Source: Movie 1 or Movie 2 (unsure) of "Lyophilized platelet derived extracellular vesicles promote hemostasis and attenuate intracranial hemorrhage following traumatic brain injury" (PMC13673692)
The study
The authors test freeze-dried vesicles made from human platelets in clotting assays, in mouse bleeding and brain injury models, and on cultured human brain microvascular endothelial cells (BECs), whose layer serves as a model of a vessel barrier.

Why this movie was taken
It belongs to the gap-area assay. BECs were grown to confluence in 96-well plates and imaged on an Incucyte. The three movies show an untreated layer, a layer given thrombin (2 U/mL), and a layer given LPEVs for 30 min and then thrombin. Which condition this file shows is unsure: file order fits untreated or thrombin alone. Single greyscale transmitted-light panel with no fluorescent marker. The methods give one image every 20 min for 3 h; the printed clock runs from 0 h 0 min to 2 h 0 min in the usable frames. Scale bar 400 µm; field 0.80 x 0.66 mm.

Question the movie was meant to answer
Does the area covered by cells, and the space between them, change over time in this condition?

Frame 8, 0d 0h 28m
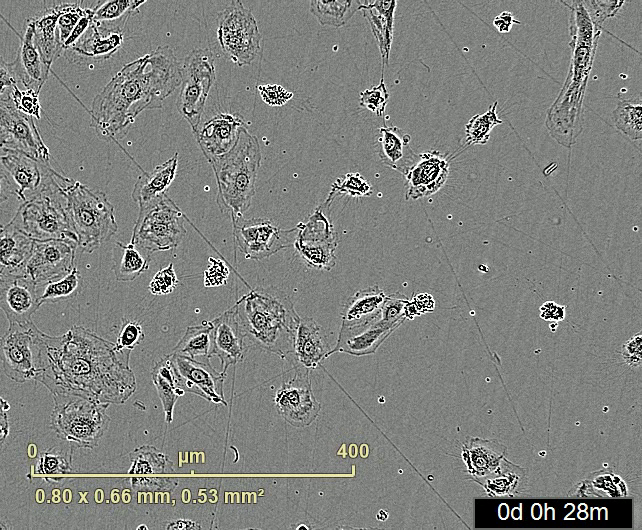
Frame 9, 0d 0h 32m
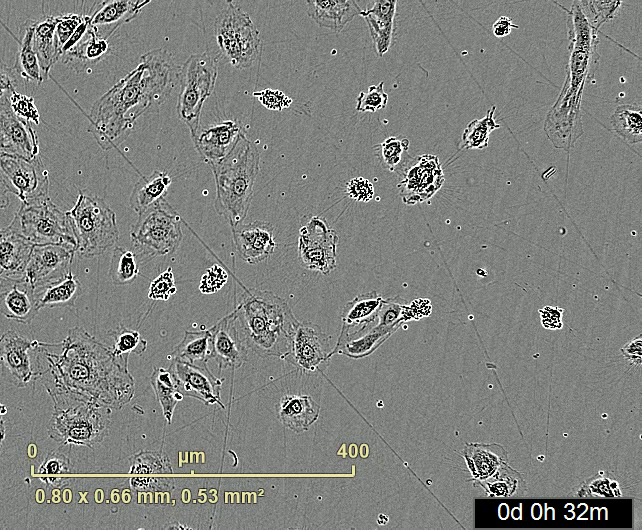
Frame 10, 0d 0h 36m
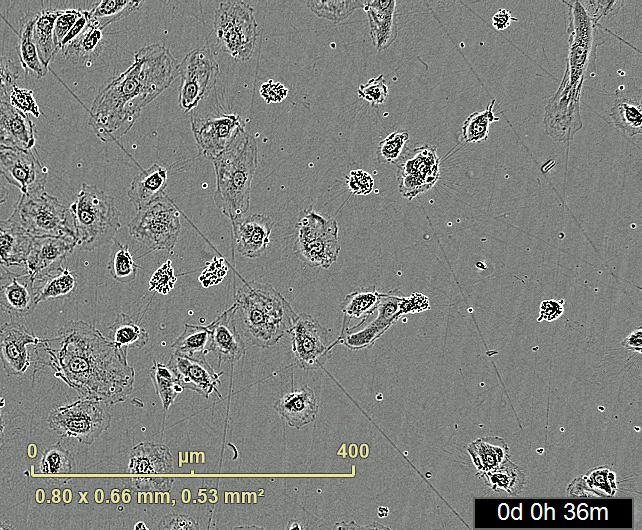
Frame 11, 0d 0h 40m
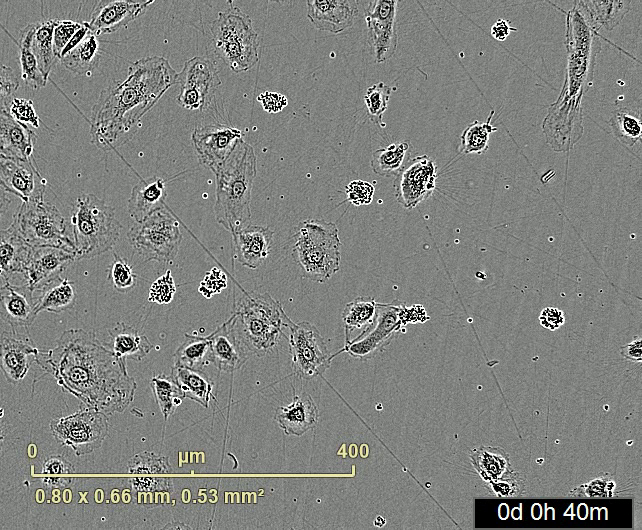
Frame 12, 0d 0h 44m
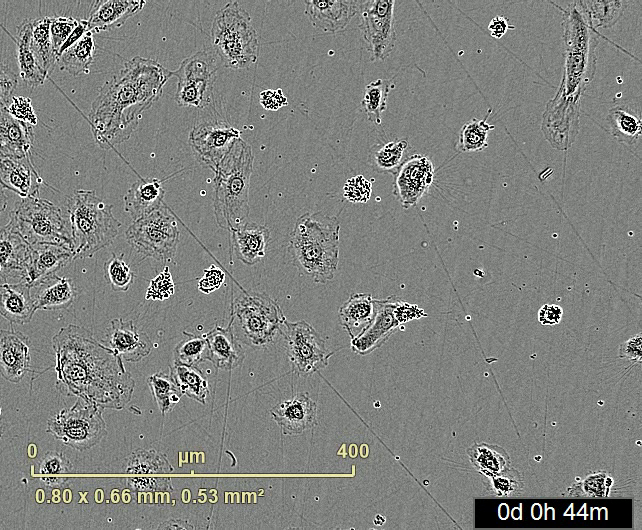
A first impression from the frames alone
Fully contracted cells wait for very different times, then flatten abruptly one by one. Seen: these cells reach a compact, knobbly state by about 24-28 min and hold it. The inner border cell opens at about 1h12m, the cell beside the binucleate cell from about 1h16-1h24m, the isolated cell at about 1h28-1h36m, and the outer border cell at about 1h56m. Each turns from knobs to lobes to a flat sheet with a visible nucleus in one to a few frames. Known: thrombin-induced RhoA signalling is usually described as one transient with gradual recovery. Inference: in single cells, recovery behaves like escape from a stable contracted state. A smooth area curve for the whole field would then reflect the spread of waiting times as well as the speed of re-spreading. The isolated cell shows that release does not need a neighbour.

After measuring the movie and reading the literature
Blebbing vessel cells re-flatten one by one
In a well that fits thrombin treatment, seven of eight rounded, knobbly brain vessel cells flattened again within two hours, each by a quick change of shape but at different times.

What could not be tested comes first. The file does not name its condition, no contractile or adhesion signal was imaged, and no inhibitor was used. Cause is therefore inferred throughout.

The reader saw correctly. As the sparse field contracts, some endothelial cells lose their lamella and become compact bodies covered in small knobs, which look like blebs. All four named cells later turn lobed and flat within one to a few 4-min frames at the stated times. Four more were found by eye. Of these eight, seven release: six at 1h08-1h28 and one at 1h56. One has not opened at 2h. Two releasing cells touch no neighbour, so contact is not required.

The reader's inference, escape from a stable contracted state, is only partly supported. Four of six outlined cells enlarge by 11-40% while still knobbly, and the dwell times are more clustered than a constant chance of escape predicts (eight hand-timed cells). But the evidence for steady relaxation is mixed. Only two of six rise clearly over the last ten frames before release. The top-right cell opens with almost no enlargement, and a cell in MOESM3 is flat over the frames that could be measured. The cell that stays closed shrinks overall, then enlarges late without opening. A fading drive crossing a threshold is still the simplest account, at about even odds; a bistable circuit or slow rebuilding of adhesions remains open.

Six followed cells that kept a lamella began re-spreading before the first knobbly release. At least two did not, so the field does not divide cleanly into two classes.

The untreated-like movie shows no such cell in nine frames. The movie that fits LPEV plus thrombin has two: one opens, one does not. Counts are too low to compare treatments.

The source passages and supplement discuss gap area, permeability and cell density; Fig. 1G-I could not be opened in this session. The nearest opened paper, PMC4802415, already shows blebbing, re-spreading and population averages made of single-cell switches in a cancer line. Thrombin-induced blebbing is known in the same line, and HUVEC Rho signals end within 15 min with recovery in 1-2 h. Seven searches found no release timing in endothelium; that is not proof of absence. What remains is a small new case: timed release in seven of eight cells of one well. Single-cell timing over many wells, with a ROCK inhibitor at 50 min, would test the cause.

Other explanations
1) Bistable contractility, the reader's idea: release as escape from a stable contracted state. For: sharp change; cells opening with no clear enlargement (top-right, MOESM3 cell); long outliers; bistability with blebbing and re-spreading in MDA-MB-231 (PMC4802415). Against: enlargement in 4 of 6; clustered dwells. A bistable circuit driven over threshold by a fading signal looks the same here. Needed test, hysteresis, not possible. About 0.25.
2) Adhesion limit: a cell that lost its lamella must rebuild adhesions. For: six cells keeping a lamella re-spread earlier. Against: at least two such cells did not. Untested. About 0.18.
3) Dying or dividing cells: 7 of 8 re-spread; no division seen in the crops; no viability marker, so the unopened cell could be dying. About 0.04.
4) Focus or sampling artefact: changes fall at different frames beside sharp debris. About 0.03.
5) Neighbour help: not required, since 2 cells release without contact; the MOESM3 cell that stayed knobbly was surrounded by neighbours. An influence is untested.

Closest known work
Nearest opened: PMC4802415 (passages): MDA-MB-231 cells under PAK inhibition show bistable RhoA/Rac1, contraction with blebs, re-spreading when inhibitor is lowered, and population averages made of single-cell switches in migration speed. Same concept; differs in cell, stimulus and readout.
PMC9016622 (opened passages): thrombin/PAR1 causes myosin-dependent, non-apoptotic blebbing in MDA-MB-231, delayed in some cells. Same agent; differs in cell; no spontaneous re-flattening times in the passages read.
PMC4857094 (opened passages): HUVEC Rho sensors back to baseline by 10-15 min after thrombin, monolayer recovery in 1-2 h.
PMC4807848 (opened passages): rounded CHO cells store surplus surface in bleb-like protrusions.
PMC7339229, PMC4254100: search listings only.
Left as new: hand-timed bleb-to-lamella release in 8 brain endothelial cells of one well (7 released), in a condition that fits thrombin.

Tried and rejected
Overlap tracking at low threshold fused most cells. Windowed tracking is valid only in the knobbly phase; left-edge cell unusable. Whole-field cover (68% to about 50%, then 56%) is threshold-dependent, and the strong-texture count scored MOESM3 above the main movie, so neither is used. The MOESM3 cell area is usable only for f18-22 and shows no enlargement. First registration script failed. A clean two-class split and steady enlargement in every cell were rejected on the counts.

